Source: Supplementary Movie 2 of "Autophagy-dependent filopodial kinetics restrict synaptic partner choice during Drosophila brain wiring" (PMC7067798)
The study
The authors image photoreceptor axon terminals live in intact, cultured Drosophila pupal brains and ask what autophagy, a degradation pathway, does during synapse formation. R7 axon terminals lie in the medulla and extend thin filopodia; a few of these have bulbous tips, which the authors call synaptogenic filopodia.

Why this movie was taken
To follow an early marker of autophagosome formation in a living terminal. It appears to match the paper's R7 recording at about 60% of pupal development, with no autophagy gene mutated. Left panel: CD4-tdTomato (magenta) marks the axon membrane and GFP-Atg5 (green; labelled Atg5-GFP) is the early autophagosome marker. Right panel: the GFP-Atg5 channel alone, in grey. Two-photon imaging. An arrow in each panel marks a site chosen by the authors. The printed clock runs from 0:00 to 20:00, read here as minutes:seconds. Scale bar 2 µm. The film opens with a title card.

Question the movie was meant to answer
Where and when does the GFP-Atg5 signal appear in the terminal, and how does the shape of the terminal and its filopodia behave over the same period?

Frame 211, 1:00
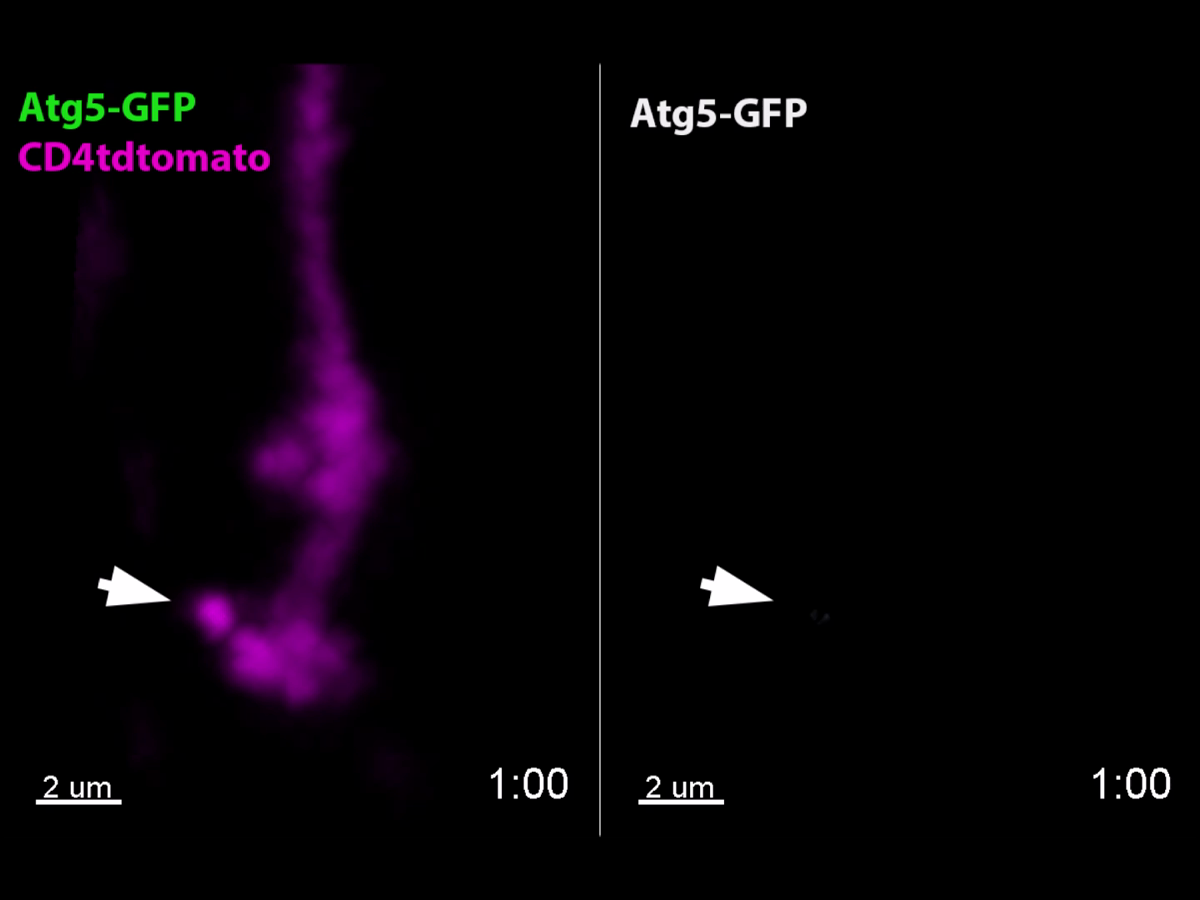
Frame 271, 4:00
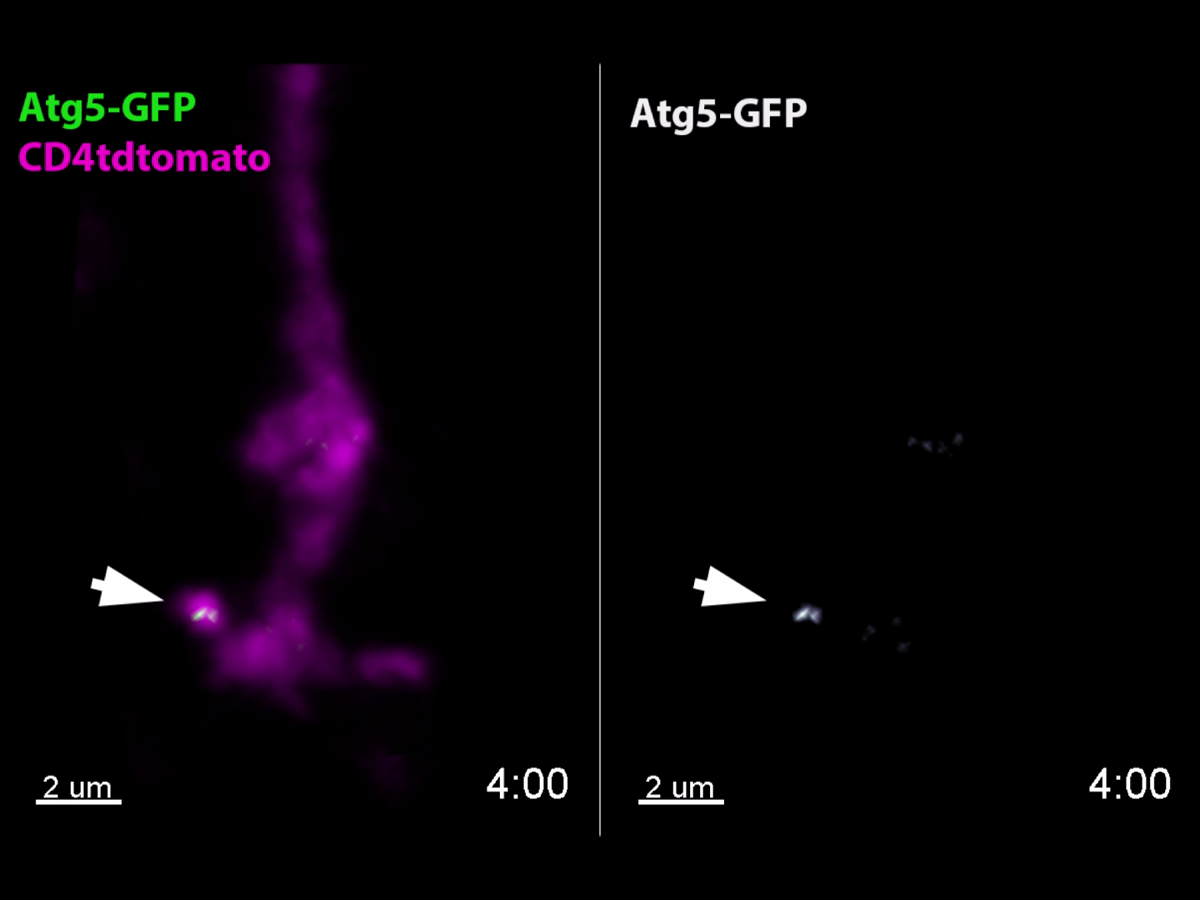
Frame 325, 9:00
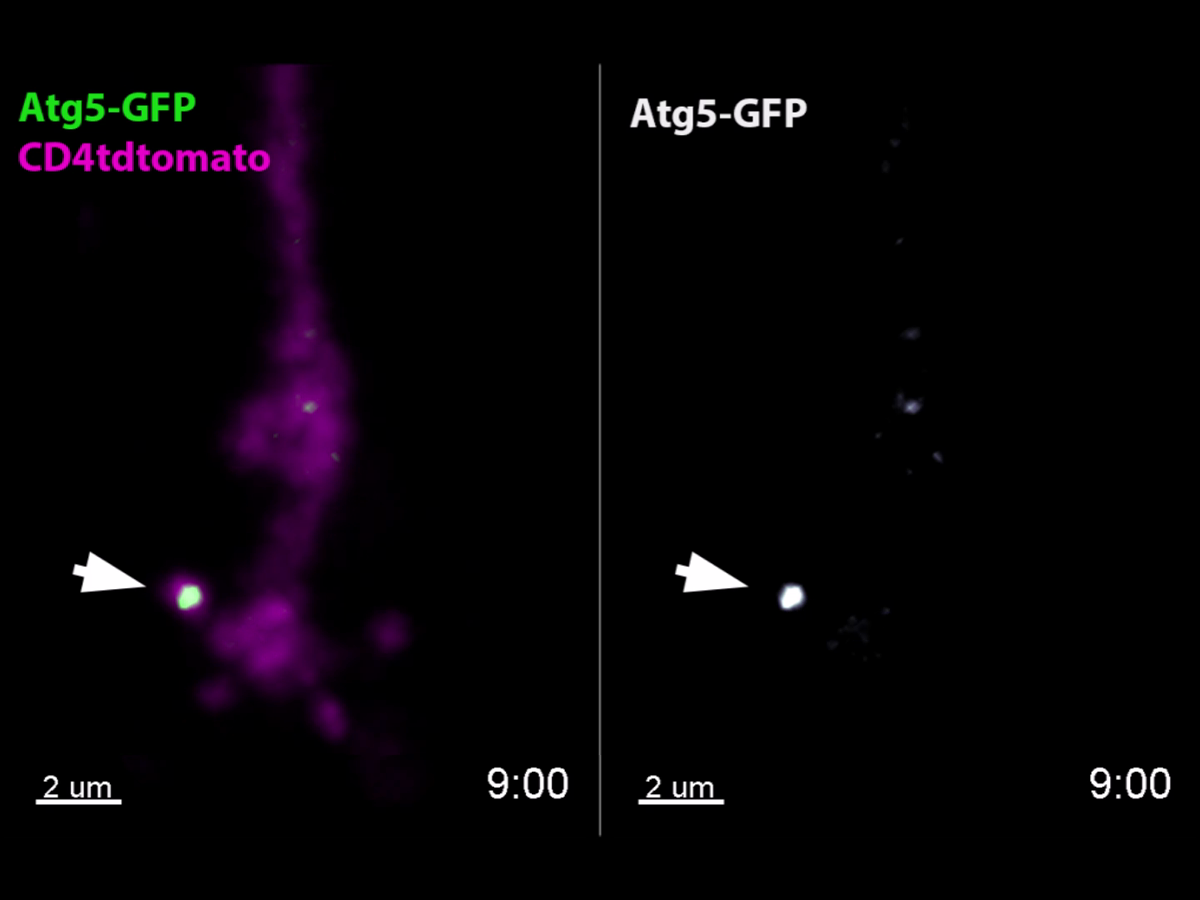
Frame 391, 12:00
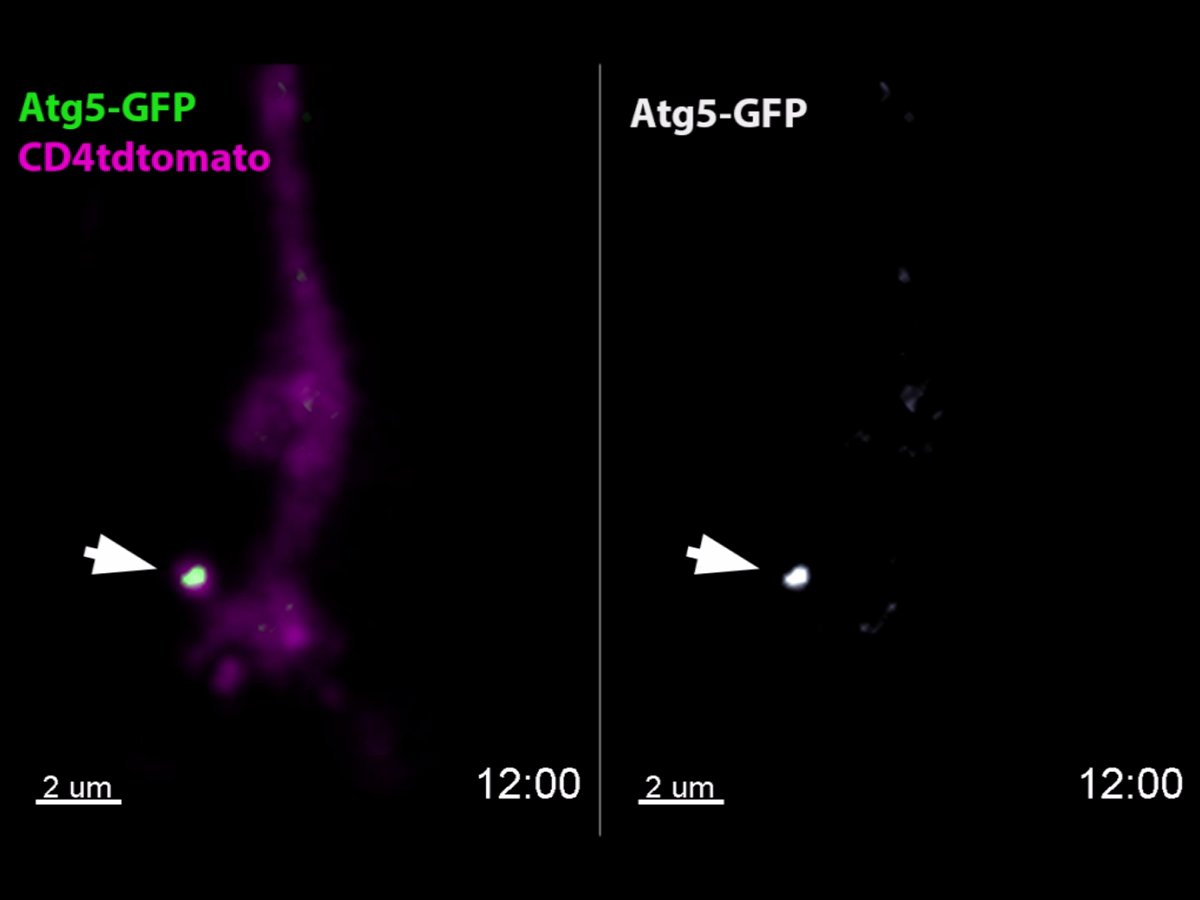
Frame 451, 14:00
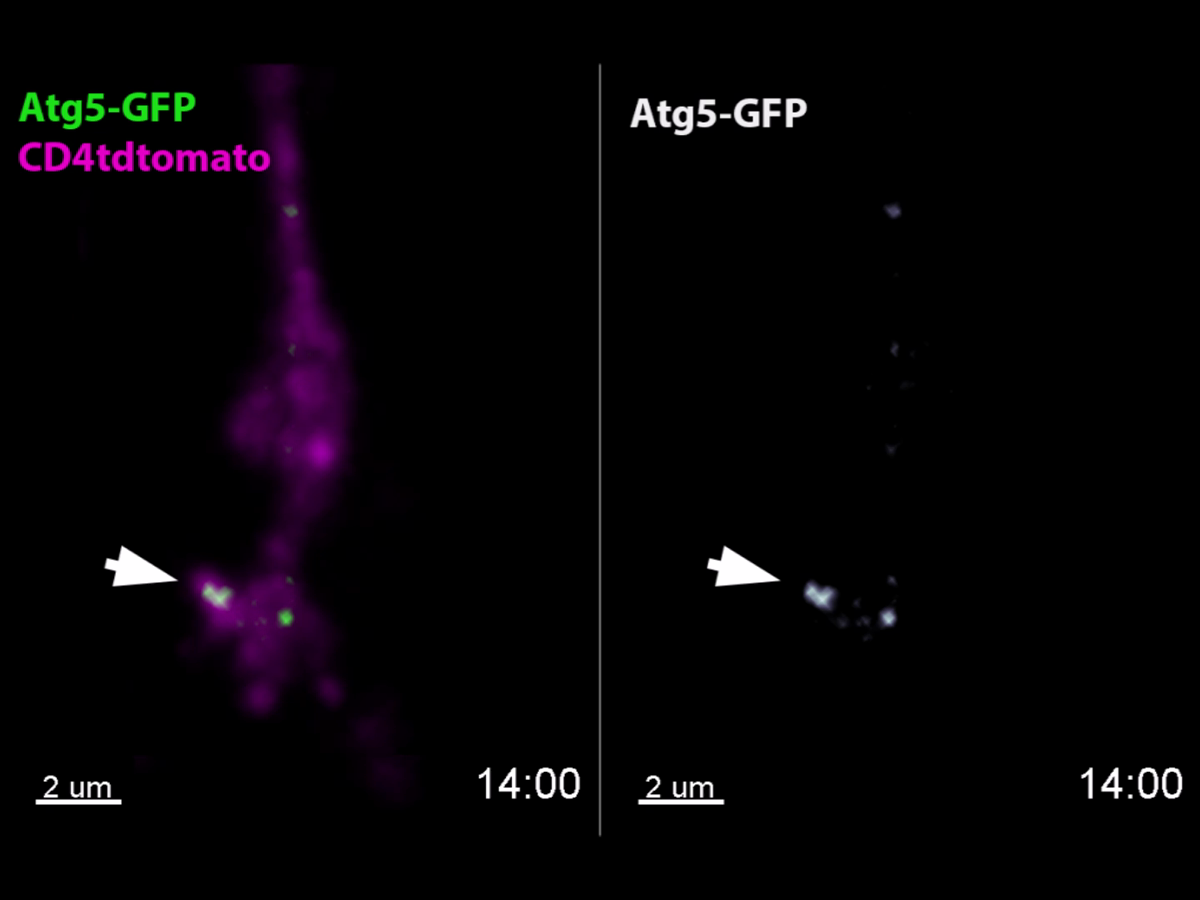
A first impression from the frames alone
The neck thins before Atg5 gathers and is broad again when the Atg5 structure moves inward. Seen: at 0:00 a clear CD4-tdTomato neck joins bulb and ending. At 1:00 it is thinner and dimmer, while Atg5 is only faint specks. From 2:00 to 12:00 the bulb looks almost detached, and Atg5 builds and stays inside it. At 13:00 Atg5 lies toward the former gap, and at 14:00 membrane joins bulb and ending broadly. Established: narrow necks can slow exchange between compartments, and a structure about half a micrometre wide should not pass a thinner neck unchanged. Inference: neck constriction might isolate the bulb and help retain a growing isolation membrane, so that neck widening, rather than autophagy itself, sets the moment of collapse. The neck could instead be out of focus or below the display range.

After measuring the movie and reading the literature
Filopodium link dims, then bulb retracts with Atg5
In one nerve-ending bulb, the link to the terminal dims in the same minute that an early autophagy marker first appears and brightens as the bulb moves back; this fits a filopodium stretching and retracting, and whether the neck acts as a gate was not tested.

The test that would decide this, photobleaching across the neck in many bulbs, cannot be run here. The film shows one bulb, at one-minute steps with minutes 3, 5 and 6 missing.

An R7 terminal in the pupal fly brain puts out a bulb-tipped filopodium in which GFP-Atg5, an early autophagosome marker, gathers before the filopodium collapses. The first reader proposed that a thinning neck isolates the bulb and that its widening times the collapse.

The brightness change is real in this bulb. Relative to the axon stalk, the link falls from 1.42 at 0 min to 0.94 and 0.36 at 1 and 2 min, stays at 0.41-0.66 from 7 to 12 min and returns to 0.73 and 1.02 at 13 and 14 min. The stated order is not. Atg5 specks are already in the bulb at 1 min, and at 4 min the link brightens to 0.88 while Atg5 more than triples. Width itself is unresolved.

An ordinary filopodium explains most of it. Link brightness falls with bulb distance (rho -0.84, 13 points). Processes on the same terminal with no GFP at their tips (10 of 10 readings) have links as faint or fainter, though their tips are also dimmer. Two of two control bulbs in Movie 3 keep thin shafts for an hour, without Atg5 imaged. The second terminal in Fig. 5a has a thin link before Atg5 and a visible link while Atg5 is bright.

Some results went against the simplest form of this reading. Sliding an unchanged bulb inward predicted the link in only 1 of 5 independent frames; at 0, 1, 4 and 13 min the link was brighter than overlap allows. Changes from step to step were opposite in sign in 8 of 12 steps. Fig. 5a 0', which probably is movie minute 3, shows a set-off bulb without visible Atg5. So membrane probably did leave and re-enter the link. Extension and retraction would do this; so would constriction.

The inward move is not Atg5 squeezing through a gate. At 14 and 15 min the membrane bulb and Atg5 travel in together, which is the collapse the paper reports.

I found no neck measurement in the paper, its reviews or supplements. Neck barriers are known in dendritic spines. What is seen is a link that dims and returns in one bulb; the cause, and any effect on Atg5, is untested. The gating idea in its full form stays possible but unlikely, about 6%.

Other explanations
1. Neck constriction isolates the bulb, retains Atg5 and its widening times collapse (about 9%). For: real link change beyond overlap (4 of 5 frames); link brighter than predicted at 13 min, when Atg5 first stretches inward; Fig. 5a 0' (matched by shape to the missing movie 3 min, an inference) shows a nearly separate bulb without visible Atg5. Against: dimming and first Atg5 share one step; link brightens at 4 min with Atg5 rising; Atg5-free links as faint; second terminal (1 of 1) has a thin link before Atg5 and a visible bead-like link at 6' when Atg5 is bright, then looks set off again at 9' and 12'. Exchange untested.
2. Focus, projection, blur or display floor alone (about 10%). For: two-photon, NA 1.1, processed display, link below resolution. Against: bulb stays bright (183-216, 0-12 min) while the link falls 3-4 fold; overlap fails in 4 of 5 frames. Focus cannot be tested without stacks.
3. Atg5 assembly or autophagy thins the link (about 5%). For: same minute. Against: faint links in 10 of 10 Atg5-free readings.
4. Bleaching (about 1%). Against: stalk-normalised value falls and recovers.
5. Another cause, such as contact with a partner or actin (about 5%): untestable here.

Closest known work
Nearest opened: PMC7067798 (source; keyword passages, a methods section and figures): same bulb, Atg5 at the tip, then collapse; neck not measured. What is left as new is only a one-bulb time course of link brightness. PMC4262254 (opened by keyword): septin at dendritic spine necks slows membrane flow without a complete block; the known form of the neck-barrier idea, in spines of cultured hippocampal neurons; no autophagy passage returned. PMC4728134 (opened by keyword): R7 filopodia after P+55% are few, longer, more stable and bulb-tipped; no neck passage returned. PMC10472837 (opened in full): review restating autophagosome formation at filopodial tips and destabilisation; no neck. PMC4255500 (abstract only): spine necks of 50-400 nm. Reference 14 of the source (Özel 2019) was not found in open text, so it is unchecked.

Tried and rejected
Pure blur-and-overlap as a full account: rejected, 4 of 5 independent frames exceed it. My first simulation looked more favourable because it was run from three source frames and used a poor bulb centre at 14 min (129 against true peak 163); corrected in a check. Bleaching as sole cause: rejected by stalk normalisation. Width: unresolved, no trend. The first path search took wrong minima at 0 and 14-15 min. Arrow pixels contaminate total GFP at 15-17 min, so only blob positions were used. Movie 3 is a surface rendering, so neck intensity was not measured. Movie 1 (15-min steps, Brp) is uninformative.

